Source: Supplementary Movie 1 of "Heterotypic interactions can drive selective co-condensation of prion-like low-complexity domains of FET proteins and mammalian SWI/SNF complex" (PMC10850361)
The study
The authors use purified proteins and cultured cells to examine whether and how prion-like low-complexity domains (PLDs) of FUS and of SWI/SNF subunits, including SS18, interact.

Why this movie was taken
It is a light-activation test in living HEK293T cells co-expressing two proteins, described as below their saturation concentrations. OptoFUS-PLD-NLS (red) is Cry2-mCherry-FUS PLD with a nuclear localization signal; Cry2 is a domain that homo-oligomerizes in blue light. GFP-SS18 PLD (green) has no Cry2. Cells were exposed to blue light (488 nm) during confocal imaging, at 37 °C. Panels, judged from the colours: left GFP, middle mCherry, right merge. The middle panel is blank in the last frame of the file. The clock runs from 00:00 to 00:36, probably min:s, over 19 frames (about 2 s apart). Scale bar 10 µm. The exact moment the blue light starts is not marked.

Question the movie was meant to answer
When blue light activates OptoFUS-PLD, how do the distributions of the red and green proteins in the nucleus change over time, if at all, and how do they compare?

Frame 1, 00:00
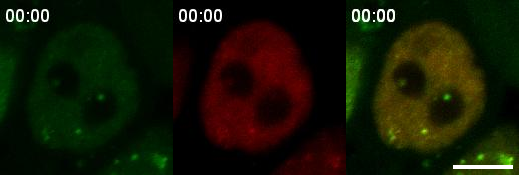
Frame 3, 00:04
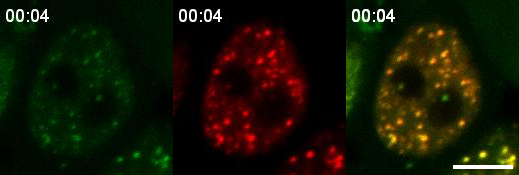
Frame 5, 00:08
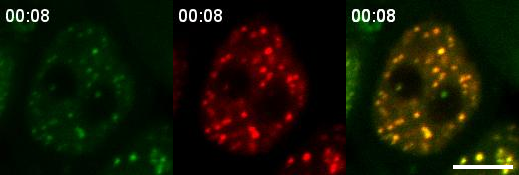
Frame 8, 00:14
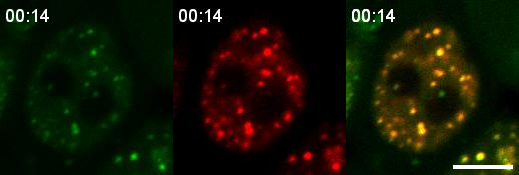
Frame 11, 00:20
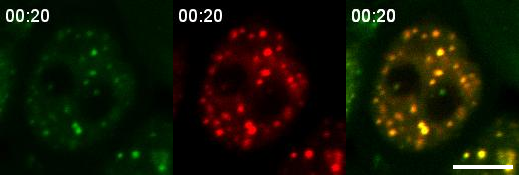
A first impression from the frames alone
An SS18 PLD focus inside a nucleolus stays almost free of FUS PLD while nearly all nucleoplasmic foci become mixed. Frames: this focus is present before visible clustering and stays GFP-dominated in every merged view to 00:36, while SS18 foci in the nucleoplasm gain OptoFUS-PLD within about 2 s. Waiting does not fix it, so a short delay is unlikely. Inference: SS18 PLD can sit in a state or compartment that FUS PLD cannot enter. The nucleolus may exclude Cry2-FUS oligomers, the SS18 PLD tyrosines may already be occupied, or the focus may have another composition. It also argues against simple GFP bleed-through or nonspecific stickiness as the cause of co-localization elsewhere.

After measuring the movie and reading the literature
A nucleolar SS18 spot takes little FUS
After light makes FUS cluster, one green SS18 spot inside a nucleolus gains only a little FUS and two other nucleolar SS18 spots gain more but still less than typical spots outside, so the nucleolus reduces FUS uptake without blocking it; the cause is untested.

First, what cannot be tested: there is no z-stack, nucleolar marker, FRAP or GFP-only movie, and the extreme case is one focus in one cell. The cause is therefore inferred.

Blue light makes FUS PLD cluster within one frame, and SS18 PLD joins. The first reader noticed a green SS18 spot in the lower nucleolus that seemed to stay nearly free of FUS. The spot is real and present in 19 of 19 frames. It is not free of FUS: red contrast rises from 5.5 to 13 in one frame and averages 15, above nucleolar control positions in 18 of 18 frames. The merge exaggerates its greenness by doubling green.

What survives is a strong deficit. With saturated foci excluded, its red-to-green ratio is below every nucleoplasmic focus in 17 of 17 frames, 0.41 against a median of 3.59. Correcting for local diffuse protein leaves five- to eightfold, depending on whether the green offset is removed. Supply therefore may or may not contribute; the two corrections disagree.

A compartment that FUS cannot enter is refuted. A second SS18 spot, in the upper nucleolus, gains red within one frame; so does a nucleolar spot in Movie 3 by its third frame; and a red-dominated spot appears in a Movie 2 nucleolus. Yet these are not ordinary either, which counts against a simple 'one odd spot' story: the upper spot is below every nucleoplasmic focus in 11 of 11 frames, and the Movie 3 spot is below the median in 34 of 34 frames but below the minimum in only 11. So 3 of 3 nucleolar SS18 spots, in two cells, take less FUS per SS18, to very different degrees. The GFP-dominated form itself did not repeat in either other movie.

The favoured explanation is a FUS-poor nucleolar environment plus, for the lower spot, different composition or packing, perhaps an intranucleolar deposit of overexpressed protein, a known kind of structure. The 3.5-fold difference between the two spots of one nucleus favours a focus-specific part; their similar fold gain in red (2.9 and 2.6) weakens it. Bleed-through is capped at about a tenth of the green by frame 1, so that side remark of the reader holds; nonspecific stickiness is not excluded.

The source paper shows this cell in Fig. 7d with the nucleolar green spots visible but unlabelled, and I found no passage on nucleoli. A z-stack with nucleolar markers, GFP-only cells and a many-cell count would decide it.

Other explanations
A. FUS oligomers cannot enter the nucleolus at all (about 5%). For: nucleoli are dark in red. Against: red rises at 3 of 3 nucleolar GFP foci and at one red spot in a Movie 2 nucleolus.
B. Low local FUS supply alone, ordinary affinity (about 20%). For: 3 of 3 nucleolar foci are red-poor. Against: the 3.5-fold difference between two foci in similar nucleolar surroundings; the offset-corrected deficit of the lower focus is still 8-fold.
C. Green signal that is not normal GFP-SS18 PLD (autofluorescence, free GFP) (about 10%). Not excluded; no GFP-only movie. Simple GFP bleed-through does not explain the red: frame 1 caps it at R/G about 0.10, later 0.42.
D. Focus out of plane or in an invagination, with neighbours distorting ratios (about 10%). Profiles show nucleolus on most sides, but no z-stack.

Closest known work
PMC10850361 (source, opened): nearest. SS18 PLD foci seed OptoFUS PLD; this exception is visible in Fig. 7d but not described or measured. It also suggests that homotypic interactions may outweigh heterotypic ones for BRG1 PLD Aro++.
PMC6497782 (opened), review: nuclear proteins collect in intranucleolar bodies and aggresomes, which can form on overexpression alone. Same: a spot of an overexpressed protein in a nucleolus. Different: no light-induced FUS, no SS18 in the passages read.
PMC9117659 (opened): GFP-SS18 puncta exchange about 73% with half time about 6.9 s. No nucleolar foci in the passages returned.
PMC10187436 (opened): PLD mixtures organise by homotypic versus heterotypic strength; not a nucleolar study.
Left as new: the measured lower FUS-to-SS18 ratio in 3 nucleolar foci, one extreme.

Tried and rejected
'Almost free of FUS' as absence: rejected (18 of 18 frames above control). 'Cannot enter': rejected. Slow filling: no trend after frame 2. Saturation as cause of the deficit: rejected by excluding saturated foci. Panel offset 0 to -1 pixel. Merge colour as evidence: rejected.
My own first reading, that the upper focus mixes like nucleoplasmic foci and that low supply explains half the deficit, did not survive the offset and minimum tests and is withdrawn.
Limits: some nucleoplasmic tracks jump or merge, so per-frame populations were used; red background is 0 outside cells, so slight black-level clipping is possible. Searches found no paper on SS18 PLD nucleolar foci resisting FUS.

